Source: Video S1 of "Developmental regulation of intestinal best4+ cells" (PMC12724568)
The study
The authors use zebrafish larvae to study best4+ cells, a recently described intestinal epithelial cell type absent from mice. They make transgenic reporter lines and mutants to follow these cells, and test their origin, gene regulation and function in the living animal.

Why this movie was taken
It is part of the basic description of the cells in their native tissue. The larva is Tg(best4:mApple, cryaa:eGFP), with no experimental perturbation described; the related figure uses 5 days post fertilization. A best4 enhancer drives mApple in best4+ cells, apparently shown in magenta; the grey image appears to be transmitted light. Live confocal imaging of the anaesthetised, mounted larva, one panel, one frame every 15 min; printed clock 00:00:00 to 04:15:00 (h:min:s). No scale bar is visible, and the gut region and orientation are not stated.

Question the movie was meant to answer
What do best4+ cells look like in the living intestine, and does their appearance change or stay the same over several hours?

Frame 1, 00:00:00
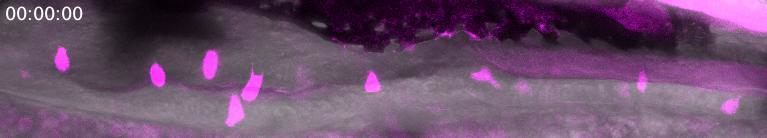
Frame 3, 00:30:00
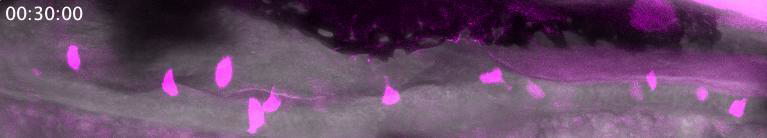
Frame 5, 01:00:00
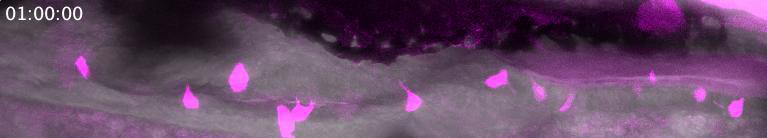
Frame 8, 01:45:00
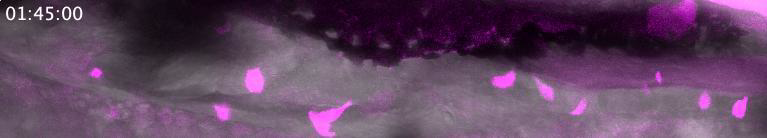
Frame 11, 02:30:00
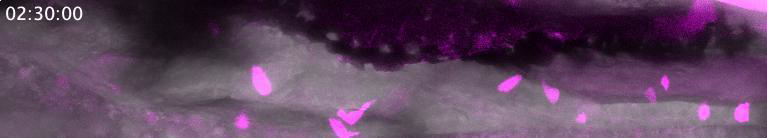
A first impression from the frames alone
At least three best4+ cells show a notched or two-cornered end, possibly a shared structure. Seen: the concave cell carries two corners around a hollow in frames 1-2, several prongs at frame 5 and a second corner again at frame 11. The farthest cell shows two corners and a notch at frame 14. The oval cell, nearly round at frame 6, shows a notched end with two corners at frame 9 and a flat, cut-off end from about frame 12. Inference: a cup-shaped or flanged end could appear round, notched or flat as the cell tilts, so part of the apparent extension and retraction may be one stable structure seen from several angles. Alternatively the hollow may be an imprint of a round unlabelled neighbour, such as a goblet cell. The large length changes of the concave cell's processes are hard to explain by tilt alone.

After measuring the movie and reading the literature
Notched gut cells: protrusions, not a shared cup
In a live fish gut, 1 of 10 labelled best4+ cells clearly shows a hollow between two prongs and 1 more shows a small late one, and because the prongs change separately and the paper already presents such prongs as moving protrusions, a fixed cup shared by these cells is not shown.

No z-stack or membrane marker accompanies this movie, so the deciding test of a cup, a protrusion or a neighbour's imprint cannot be run. What can be tested is whether the notches exist and behave as one rigid structure would.

Of 10 cells examined, one clearly has an end hollow (by eye). This concave cell has a hollow 4 px deep at frame 2 and 7 px at frame 5, and a hollow again at frames 11-12. Frame 1 is a spike on a flat top. A second, the farthest cell, gains a second corner at frame 14 that grows into a spike and hook. Its pocket depth rises from 0.8-2.0 to 4.7 px, but only frame 17 exceeds every comparison value, so this case is weaker. The third, the oval cell, does become nearly round and later flat-ended, yet its frame 9 notch is within the comparison scatter. Seven others show no clear repeated end notch.

A shared rigid cup fits poorly. The concave cell's two prongs change height separately, and the farthest cell's second prong comes late. The oval cell widens from 15 to 22 px, which tilt of a round spindle cannot give, though a flattened cell could. Movement remains a serious confounder: cells slide unequally and some sink from view.

The neighbour idea survives. In media-5, one waisted cell, averaged over 12 registered frames, has a faint ring round a dark space. The arc passes a single-frame test in only 6 of 12 frames, on a stretched display, and the dark space could lie inside the cell. In the main movie, transmitted light shows no distinct body in the hollow at frames 2 and 5. Media-4 is too coarse.

The paper already shows the clear case. Fig. 2C follows this very cell, two-pronged at 60 min and hollow at 165 min, with arrowheads for apical and basolateral projections, and the text reports protrusions extending and retracting. Fig. 2E shows a best4+ cell fitted under an enterocyte, with a nearly straight edge. Related basal filopodia occur in immature zebrafish enteroendocrine cells.

Conclusion: 1 clear and 1 small end hollow in 10 cells, best read as separate, changing protrusions in moving tissue (about 60%). Active extension is inferred, not shown. The cup is not supported; wrapping of a neighbour (about 25% including simple imprint) is open and untested for cause.

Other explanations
1. Imprint of, or wrapping round, an unlabelled rounded neighbour, about 25%; it can coexist with protrusions. For: in media-5, 12 registered frames (f21-32) average to a faint ring round a dark space beside one waisted cell; in the 150-270 degree sectors it peaks at about 16-21 grey levels, inside mostly 5-11, outside 1-3 at the far edge on most bearings. In Fig. 2E a best4+ cell fits under an enterocyte. Against: the single-frame arc test passed in only 6 of 12 frames; the display is strongly stretched; the dark space could be inside the cell (vacuole or mucus); that cell is younger and its identity is untested. In the main movie the hollow shows no distinct body: transmitted grey 95.9 against 98.8 beside it at f2 and 111.4 against 111.2 at f5; f11 is brighter (141 against 110), probably partly cell bleed. The EM edge is nearly straight. Nothing identifies a goblet cell.

2. Stable cup or flange seen by tilt, about 7%. For: tissue movement and axis turn. Against: separate prong changes and a late second prong, and only 2 of 10 cells notched. A spindle round in cross-section cannot widen from 15 to 22 px by tilt; a flattened cell could.

3. Compression, clipping or overlap, about 8% for concave and farthest cells, but likely for the oval f9 notch. Merged-pair pockets at f3-f10 are overlap and not counted.

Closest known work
Nearest: PMC12724568 (source, opened): same cell, same prongs, read as dynamic protrusions. What is left as new is only the naming of the hollow, and one media-5 cell beside a ringed dark space.
PMC11112165 (opened): immature zebrafish enteroendocrine cells have active basal filopodia, later a spindle or neuropod-like shape; similar behaviour, different cell type.
PMC6937151 (opened): zebrafish enteroendocrine cells lose apical protrusions after fat feeding; different cell and stimulus.
PMC5431925 (opened): mouse tuft cells have about 1 um lateral spinules into neighbours and a basal process; neighbour contact similar, scale and cell differ.
PMC11371329 (opened): review calling human BEST4+ cells columnar; no notch in passages read.
PMC13381698 (opened): zebrafish tuft and BEST4 cell development; no best4+ shape dynamics in passages read.
PMC13518819 (not opened; search summary only): rounded goblet cells mechanically affect enterocytes; a lead only.

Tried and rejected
Fixed-cutoff colour segmentation broke the oval cell from f10 because of clipping. The first top-edge count mistakes the overlapping pair at f3-f9 for a notch. Hull pockets also score side shoulders and long arms, and the f10 concave value (about 14.7 px) was a merged pair; one comparison cell (c371) reached 4.1 px at one cutoff, so pocket values alone were not trusted. The first media-5 tracking drifted and blurred the ring; registration replaced it (correlations 0.88-1.00). One angular-profile script failed on an empty sector and was rerun. The transmitted-light test of the hollow found no distinct body, but uses small boxes with no proven positive case, so it does not exclude a neighbour. Media-4 was too coarse.

